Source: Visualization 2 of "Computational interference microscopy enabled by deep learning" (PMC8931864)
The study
The authors train a neural network (U-Net) on paired images of blood smears to turn single-shot laser phase images (diffraction phase microscopy, DPM) into images like those of a slower four-frame phase method (SLIM). They call the output computational interference microscopy (CIM).

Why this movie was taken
It tests CIM on fresh blood from a healthy volunteer, one drop diluted in 10 ml phosphate-buffered saline, unlabelled and not stabilised. These specimens were never imaged by SLIM or used for training. Single panel, marked CIM: each frame is the network's output from one DPM exposure (2 ms, 20×/0.4 NA objective). There is no stain; colour codes optical phase, which depends on cell thickness and refractive index. No colour bar or scale bar is visible in the two frames checked. The clock runs from 00:00 to 01:39, apparently min:s over 300 frames; a figure from this movie gives successive frames as 100 ms apart, so the true interval is uncertain. The small blue-white dot at the top is unexplained, probably a software overlay.

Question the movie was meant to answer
How does CIM render unlabelled blood cells over time in a sample that is not stabilised?

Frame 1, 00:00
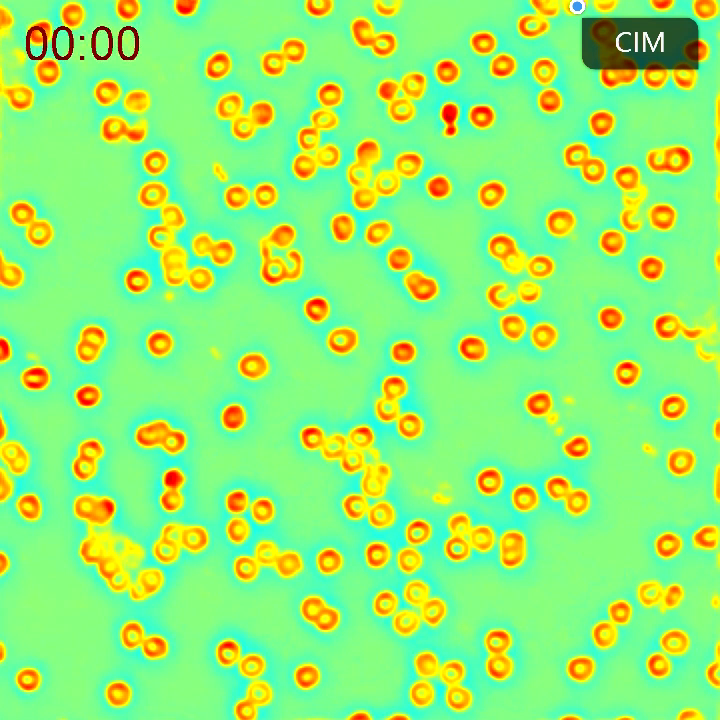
Human red cells are flexible, nucleus-free bags of haemoglobin. A spectrin-based skeleton under the membrane and an excess of surface area over volume hold them as biconcave discs, ready to deform in capillaries and exchange gas. Here phase reports thickness multiplied by refractive index, the latter set mainly by haemoglobin, so a disc lying flat gives a high rim around a lower centre. Most cells show this ring, so they have largely kept their discocyte shape in the saline. A few compact cells with little or no dimple could be tilted, stomatocyte-like or rounding up, and one high-phase body with a small knob could be a misshapen cell or two overlapping objects.

Many cells sit alone, while others touch or overlap in pairs, chains and clusters. In whole blood, fibrinogen and other plasma proteins promote face-to-face rouleaux; this dilution should weaken that bridging, so these mostly edge-to-edge contacts may reflect settling or weak adhesion. Fainter rims within clusters need not mean less haemoglobin, because phase reconstruction is less reliable in crowded areas. Small, faint particles between cells are probably platelets or debris.

With nothing fixing the cells, the movie can test whether they drift, tilt, regroup or change shape; one frame cannot show motion.

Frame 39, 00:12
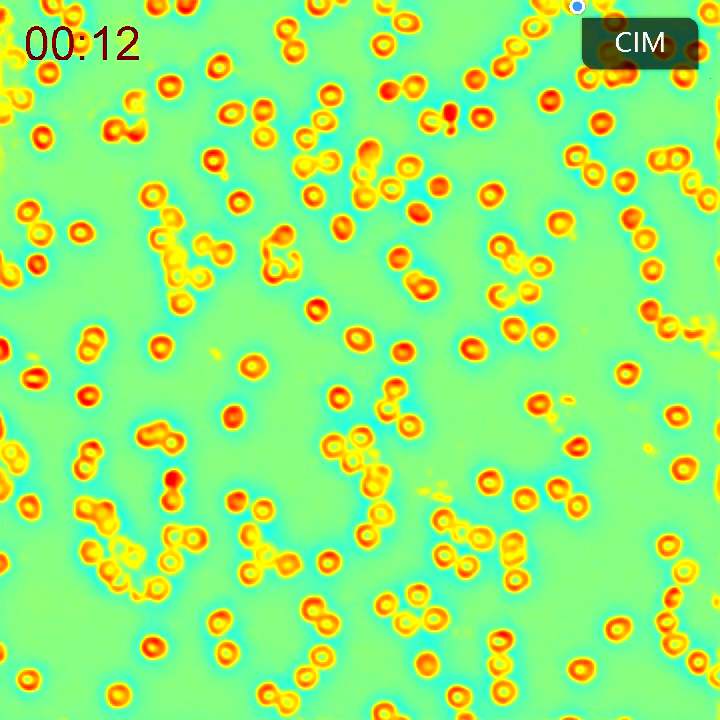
The red cells have split into two groups: those that stay anchored, probably stuck to the glass, and those carried by the fluid. The horseshoe-shaped cluster and many single discs hold their places. In the first second or so, loose cells between them shift together toward the top of the field by a bit under half a cell width. They then turn sideways and slightly toward the bottom, and at about eight seconds a brief kick carries them roughly a third of a cell width farther that way. Sideways travel reaches a few cell widths. The shared direction, and its changes, point to flow in the saline rather than Brownian motion, and red cells have no motility of their own. Small pressure changes, convection or evaporation could drive it.

Anchored cells act as obstacles. One drifting disc lodges at the end of a fixed column, and another comes to rest beside the knobbed body. That body stays put with its knob attached, but could still be one cell or two. Drift therefore explains some of the edge-to-edge contacts without plasma-protein bridging. Travelling cells largely keep their rims and dimples, so they show no obvious loss of discocyte shape yet.

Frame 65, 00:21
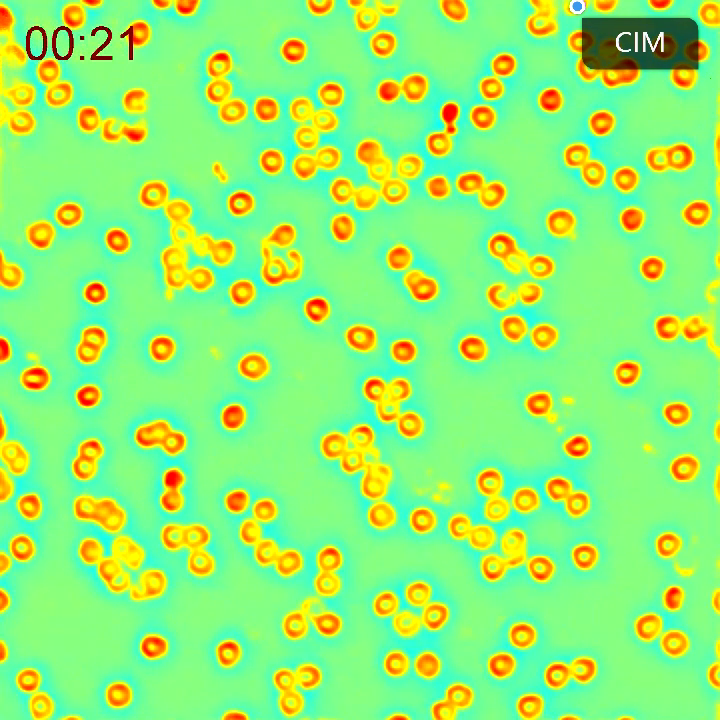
Flow keeps sorting the red cells into stuck and free, now carrying the free ones mostly sideways, with a late turn toward the top of the field for some. The disc at the lower end of the fixed column, apparently the one I described as lodged, comes free early and travels about two cell widths, so that contact was temporary. Another disc leaves behind a small elongated particle, probably a platelet or debris stuck to the glass.

One disc on the column's side barely moves at first, then speeds up as it slides across its neighbours. Probably drag slowly overcomes weak contact or steric hindrance. Other drifters leave one neighbour and meet another, such as the disc that joins an anchored pair to form a tight group, so these contacts seem weaker than the grip on the glass. Free cells cover unequal distances, perhaps because those closer to the glass meet slower fluid. Most followed cells keep their rim and dimple, with no sign of spiculation or lysis.

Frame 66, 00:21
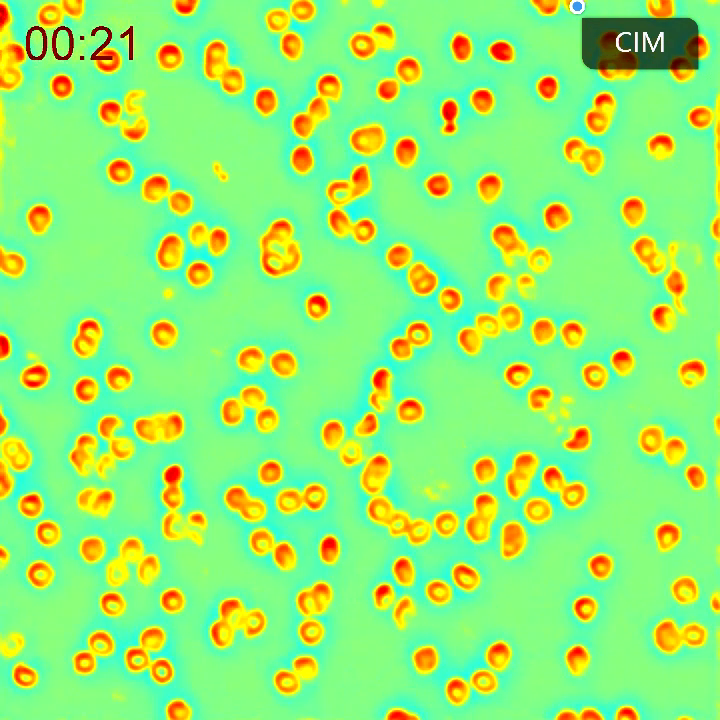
A stronger surge of flow is probably now shearing the red cells stuck to the glass. Between two successive frames, a third of a second apart by the clock, many move their bodies toward the top of the field, typically by about a quarter of a cell width and up to nearly half. Their rings become lopsided: phase piles up on that side while the opposite side narrows, some into teardrops. Small particles on the glass stay put, so the stage has not moved, and a 2 ms exposure is too short for motion blur to draw these shapes. The likely reading is cells held by a small patch of membrane, their bodies tilted or stretched downstream. Phase alone cannot separate tilt from stretch, and focus or reconstruction error could add to it, though scattered cells keep symmetric rings.

So "anchored" was too rigid: the attachment holds, but the cell body yields, as the flexible spectrin skeleton allows. Loose neighbours have been rearranged too far to follow individually; a short gap in the recording could explain part of that jump, but not the lopsided shapes. Several clusters break up, while the horseshoe-shaped one closes into a compact group. The knobbed body stays, but the disc beside it has gone.

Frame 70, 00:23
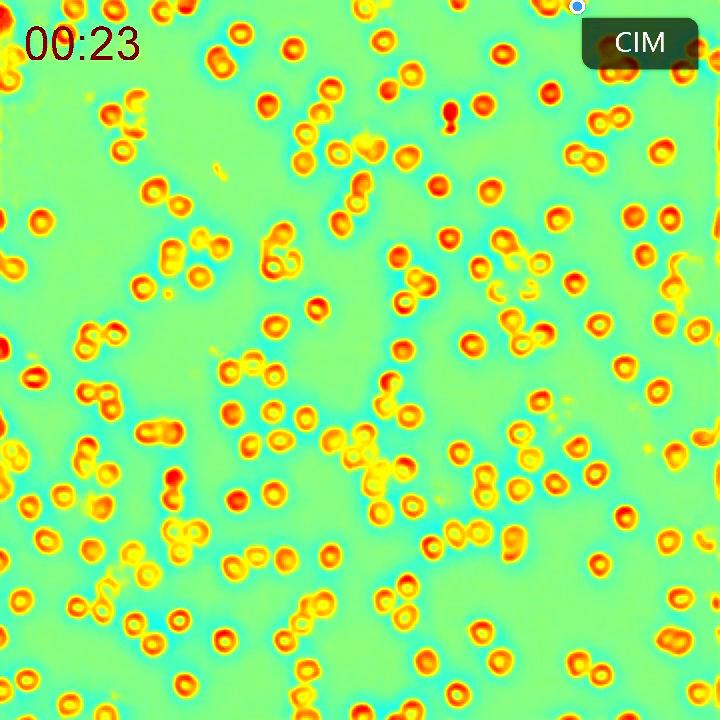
The stuck red cells are regaining their shape as the surge fades. Over about 1.3 seconds, phase that had piled up on the side toward the top of the field spreads back into even rings around central dimples. The bodies recover less completely, slipping back through about half of their displacement, so many rest slightly downstream of where they began. A notched cell beside the stationary particles becomes a round disc, and the compacted horseshoe cluster reopens, so its members kept their grip. Some cells remain lopsided.

This reversal argues against lasting damage. Stretched discs would be pulled back by the spectrin skeleton and tilted ones could settle flat, so it does not separate those readings. In human red cells squeezed for up to two minutes, shape recovered with time constants of 0.1-3 s [PMC5324053]. The pace here, if the clock is right, could therefore be the cells' own or simply follow the decaying flow. Trackable loose cells still drift toward the top of the field, then slow sharply. The knobbed body looks unchanged throughout, so it may be stiffer or more firmly held. Partial rings in crowded groups are probably reconstruction errors, not broken cells.

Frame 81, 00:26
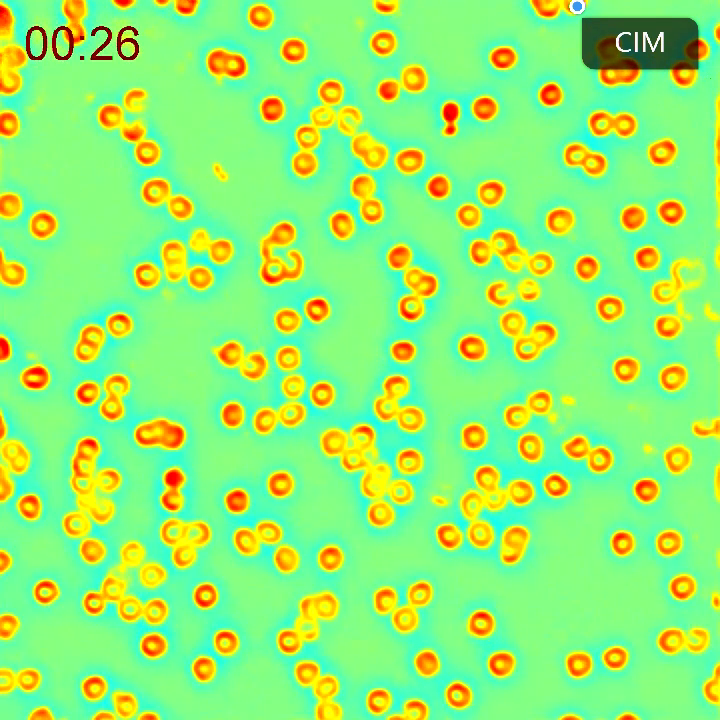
The red cells have returned to gentle drift, with the surge over. Loose discs now move diagonally toward the top of the field and sideways by up to roughly one and a half cell widths; some start mostly toward the top and gradually veer sideways. Neighbouring loose discs, including a group of four and a pair, move in near formation while a stuck disc beside each barely shifts. That again fits shared flow, with glass adhesion setting who moves.

Stuck cells have mostly regained even rings and dimples, extending the recovery, so the surge left no obvious lasting deformation. Drift keeps remaking contacts: one disc slides into a fixed column, another reaches that cluster's lower end, and two more meet below it. These look like chance encounters with obstacles, though weak adhesion could then hold them. One cell seems to grow a point, but it has moved up against a stationary particle, so this is probably overlap rather than spiculation. The knobbed body remains unchanged.

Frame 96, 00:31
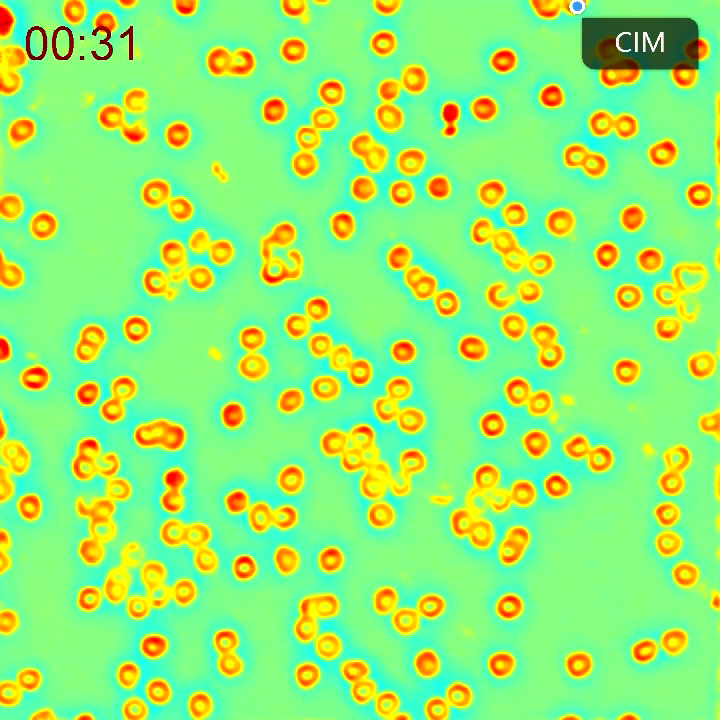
Gentle flow is still carrying the loose red cells past the stuck ones. It runs diagonally toward the top of the field and then mostly sideways, moving many by about one to two cell widths. In a loose group of five, three discs line up into a diagonal row as they drift. Their dimples stay face-on, so this is edge-to-edge alignment rather than face-to-face rouleaux. Unequal drag, or weak contact in transit, could explain it.

Obstacles deflect some drifters. One disc is turned slightly away from the general drift as it meets a stuck neighbour, while others gather into a column near the side of the field. Contacts also open: an overlapping pair slides apart into two dimpled cells.

The cell that seemed pointed has rounded as it moves off, leaving a particle behind, which strengthens the overlap reading over spiculation. The horseshoe cluster and knobbed body hold, and isolated cells keep their shapes without clear crenation or lysis.

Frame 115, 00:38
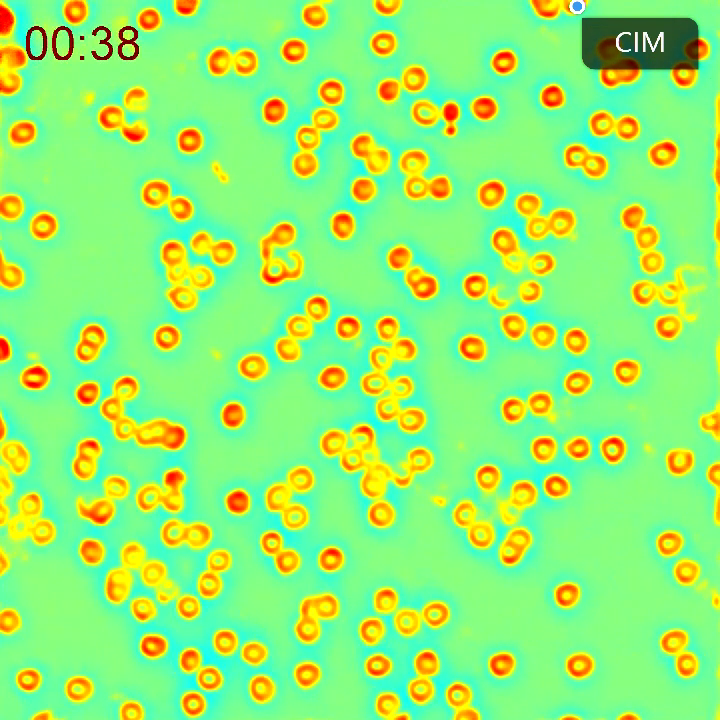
Gentle flow is still carrying the loose red cells, now at a fairly steady pace and mostly sideways, by up to about two cell widths. Some paths later bend toward the top of the field while others tilt slightly the opposite way, so local streamlines probably differ around the stuck cells.

Those stuck cells act as a sieve. The drifting diagonal row of three breaks up as its members travel at different speeds; two then gather around a stuck disc while another drifter joins the trio below it, building a longer edge-to-edge column. The row was therefore temporary alignment, not lasting adhesion. Elsewhere, a disc meets a stuck neighbour and slides partway around it, and a touching pair pivots to meet a third cell, so contact allows rolling or sliding.

One disc reaches the knobbed body, which does not budge. Isolated cells keep their rims and dimples, with no clear spiculation or lysis.

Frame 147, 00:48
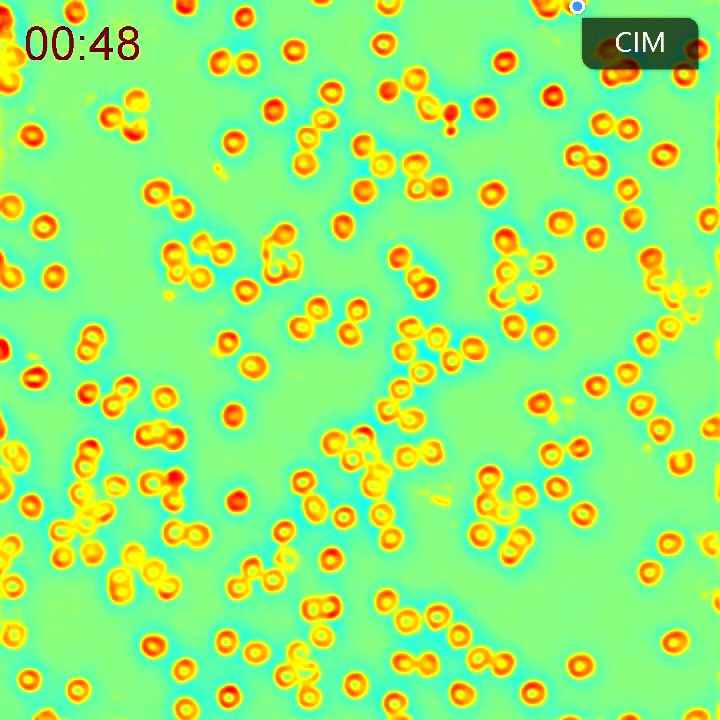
Gentle, mostly sideways flow is still turning over the groups of red cells. About three seconds in, a brief kick pushes the loose discs toward the bottom of the field by roughly a fifth of a cell width, then the earlier drift resumes and quickens near the end. Loose discs leave one stuck neighbour and stop at another. One disc detaches from a trio, drifts about three cell widths and lodges below a stuck disc. A second slides around the underside of the trio's upper disc, which stays put. Another disc peels off a diagonal row and meets a neighbour while two row members hold. The central column opens at its upper end while its lowest pair stays fixed. Cell-to-cell contacts thus still look weaker than these cells' grip on the glass.

A disc in more open space also covers about three cell widths, veering slightly toward the top of the field. Others dip past obstacles; the shared kick accounts for part of this, so locally deflected streamlines need not explain it all. One drifter gains a bump only on reaching a stationary particle, again favouring overlap over spiculation. The horseshoe cluster and knobbed body hold, and isolated cells show no clear crenation or lysis.

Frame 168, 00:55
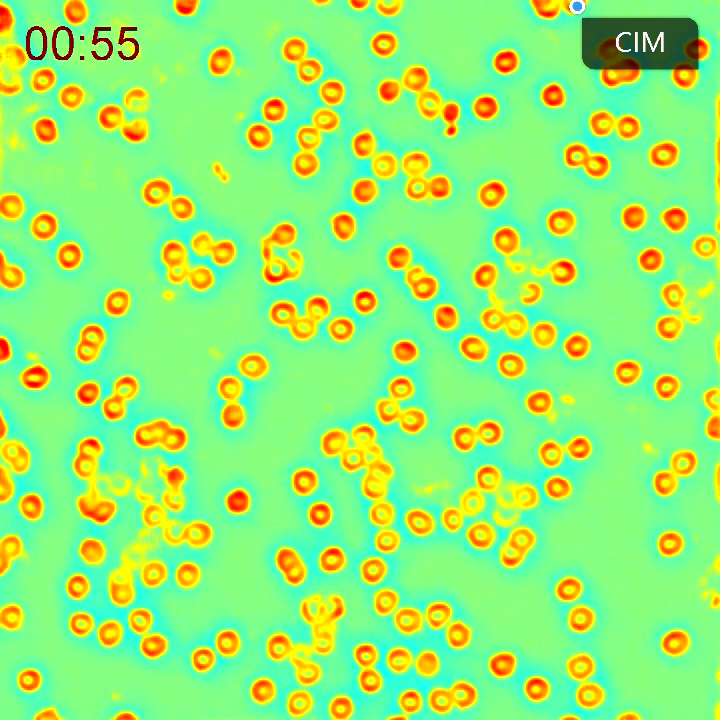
Sideways flow, now nearly twice as fast as before, is feeding loose red cells one after another along nearly the same path, which makes the streamline around an anchored obstacle visible. Several discs dip as they pass beneath the stuck disc at the foot of the central cluster, then rise toward the next anchored group. The leading disc covers about three cell widths and slows as it arrives, with two more queuing behind it. Probably the group blocks it or weakly holds it, though the whole drift also eases somewhat by then. Stuck cells show no general lean, so this faster drift is still gentle compared with the 00:21 surge. Meanwhile the upper end of the central column empties, while its lowest trio holds.

In crowded spots some rims fade almost to haze, which could suggest haemoglobin loss. But one stuck pair lower in the field loses its rims, largely regains them and fades again within seconds. Lysis would not reverse, so reconstruction error is likelier. The disc that had gained a bump has moved on, leaving its particle behind, which again supports overlap. Isolated cells keep their shapes, and the horseshoe cluster and knobbed body hold.

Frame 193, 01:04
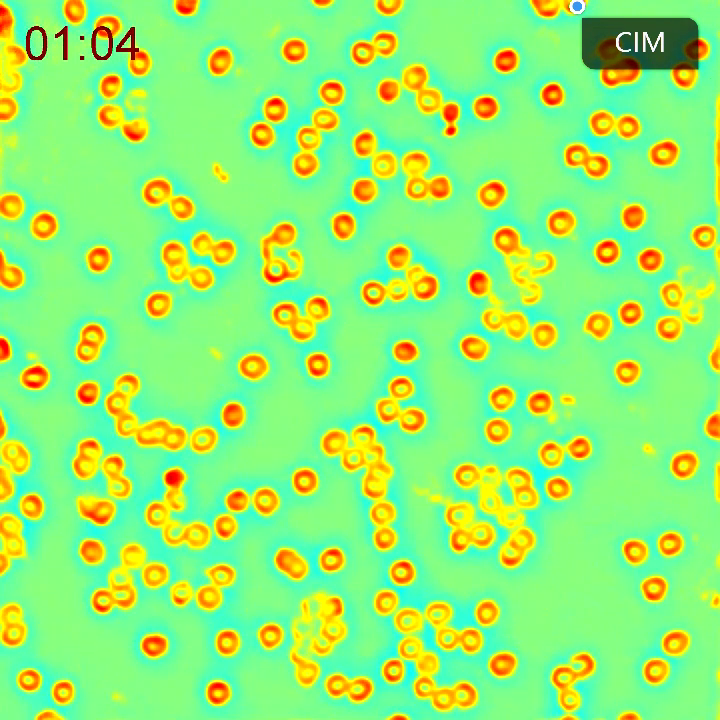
The gentle sideways flow keeps replacing cells within groups that look static. The disc at the foot of the chain below the central cluster leaves early, and another drifts about two and a half cell widths, dipping slightly, into almost the same spot. An unchanged outline therefore doesn't prove that every member is stuck. A lone stuck disc shows the deflection clearly: one drifter passes beneath it, then curves up along its far side, while a second follows and arrives underneath. Higher up, a disc slips out between two held neighbours and travels over three cell widths.

Arriving cells extend one overlapping group into an arc and enlarge the lower cluster. As crowding eases elsewhere, hazy fragments resolve into full rings, again favouring reconstruction error over haemoglobin loss. One stuck body there now stands out as compact, dimple-free and high in phase: tilt, rounding or overlap could explain it. The horseshoe cluster and knobbed body hold, with no clear lysis.

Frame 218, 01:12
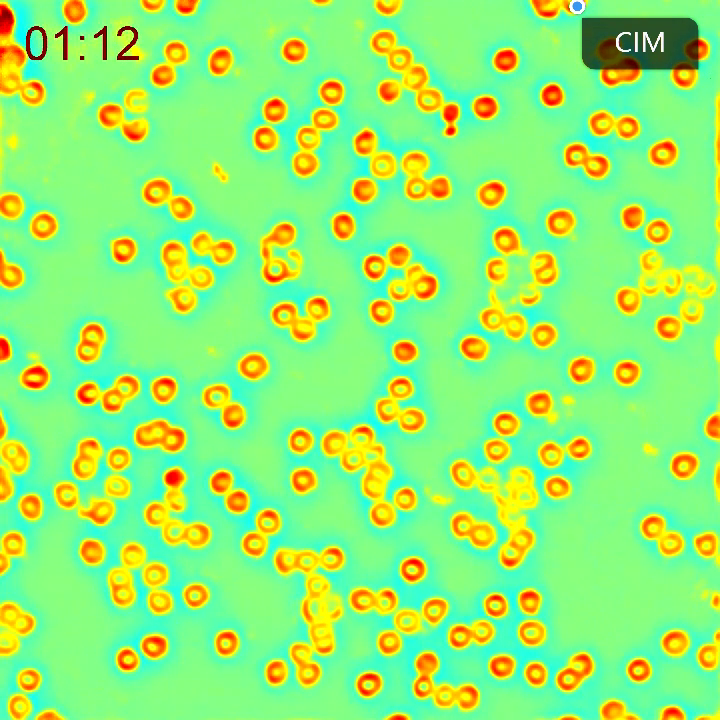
The gentle flow has tilted back toward the top of the field, and it is now rolling loose red cells around stuck ones. The newly arrived disc at the foot of the central cluster swings from below its neighbour, round its side, to its upper flank. It stays at or near contact while the neighbour barely moves, so here the newcomer was loose and the cell above it is the one that grips the glass. Weak adhesion or streamlines hugging the obstacle could explain this path.

Other drifters skirt stuck discs in the same way, one travelling nearly three cell widths, and the arc disperses around a held pair. A disc climbs the hazy lower cluster and lodges between it and an overlapping pair. That pair then opens into two dimpled discs, one now bridging to a stuck neighbour, so its elongated form was overlap, not a misshapen cell.

The compact, dimple-free body persists, making brief tilting less likely. The horseshoe cluster and knobbed body hold, with no clear crenation or lysis.

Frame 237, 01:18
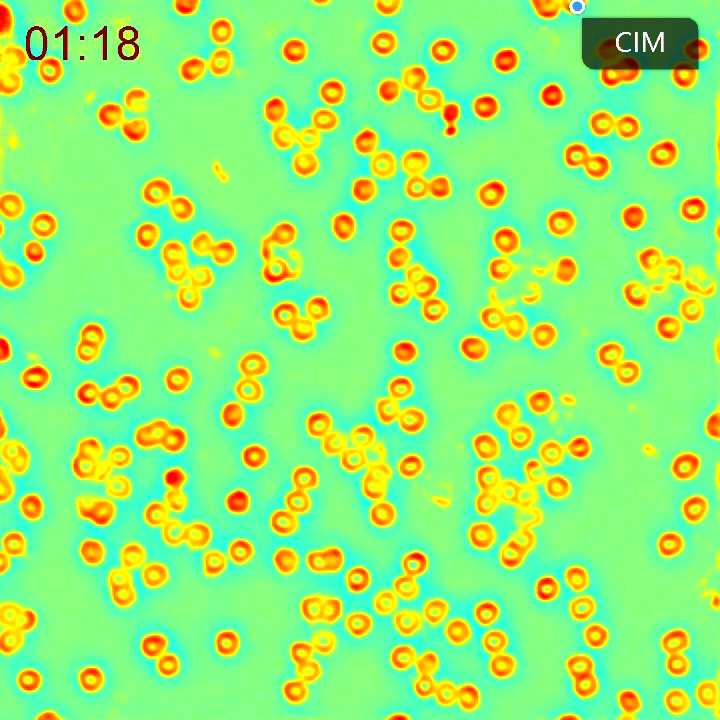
The saline now drives loose red cells diagonally, mostly sideways and partly toward the top of the field, and touching cells often move as pairs. One pair, formerly level beside the lower hazy cluster, turns steadily as it drifts, its trailing disc passing over its partner. It then docks under a lone stuck disc. A second pair nearby turns in the same sense. Uneven flow probably rotates them, with weak adhesion perhaps maintaining contact. A third pair keeps its slant and joins a stuck disc in a row of three.

The disc I saw rolling round its neighbour at the foot of the central cluster skims along the cluster's flank and comes free, so that grip was brief. The lower cluster sheds discs that regain clean rings, again suggesting its haze was reconstruction error. One stuck disc shows higher phase and loses most of its dimple after its neighbour departs; tilt or reconstruction could explain this as well as rounding. The horseshoe cluster and knobbed body hold.

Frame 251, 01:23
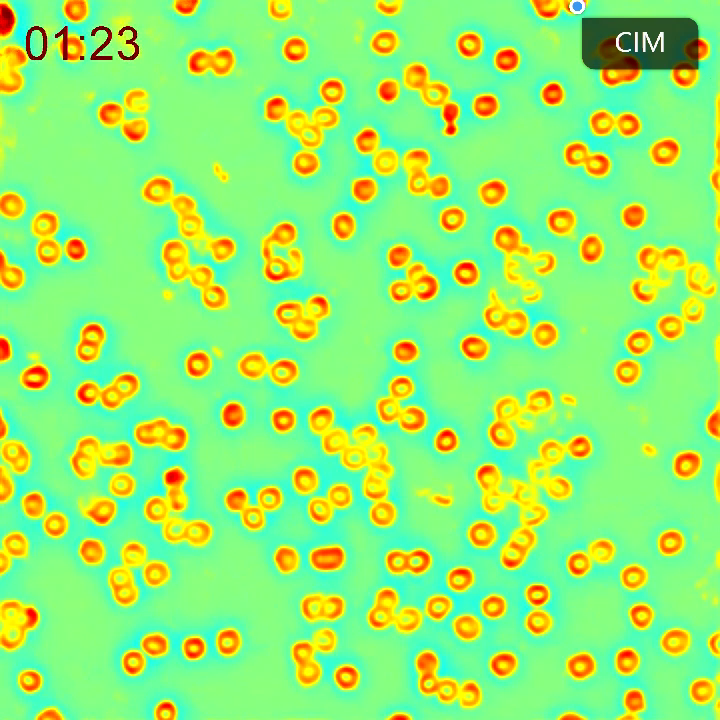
The flow carrying the loose red cells stays gentle and mostly sideways until 01:23, when a single pulse tips it toward the top of the field. Within about a third of a second by the clock, many loose discs jump diagonally by roughly half a cell width, and the slow drift then resumes. Stuck cells show no widespread lean like that in the 00:21 surge, so this pulse is probably weaker.

Two discs stacked on each other show how a contact behaves under drag. The lower one pivots slowly from beneath its stuck partner, then swings to its side during the pulse without visibly separating. The row of three does the opposite: its slanted pair slips off the stuck disc, still touching, so that docking was temporary. Another pair climbs about two cell widths to a different stuck disc. Cells also swap places: one disc slides from beneath a stuck neighbour as another docks at its side.

A column above the central cluster sheds its top and bottom discs, leaving a core of four. The horseshoe cluster and knobbed body hold, and isolated cells show no clear crenation or lysis.

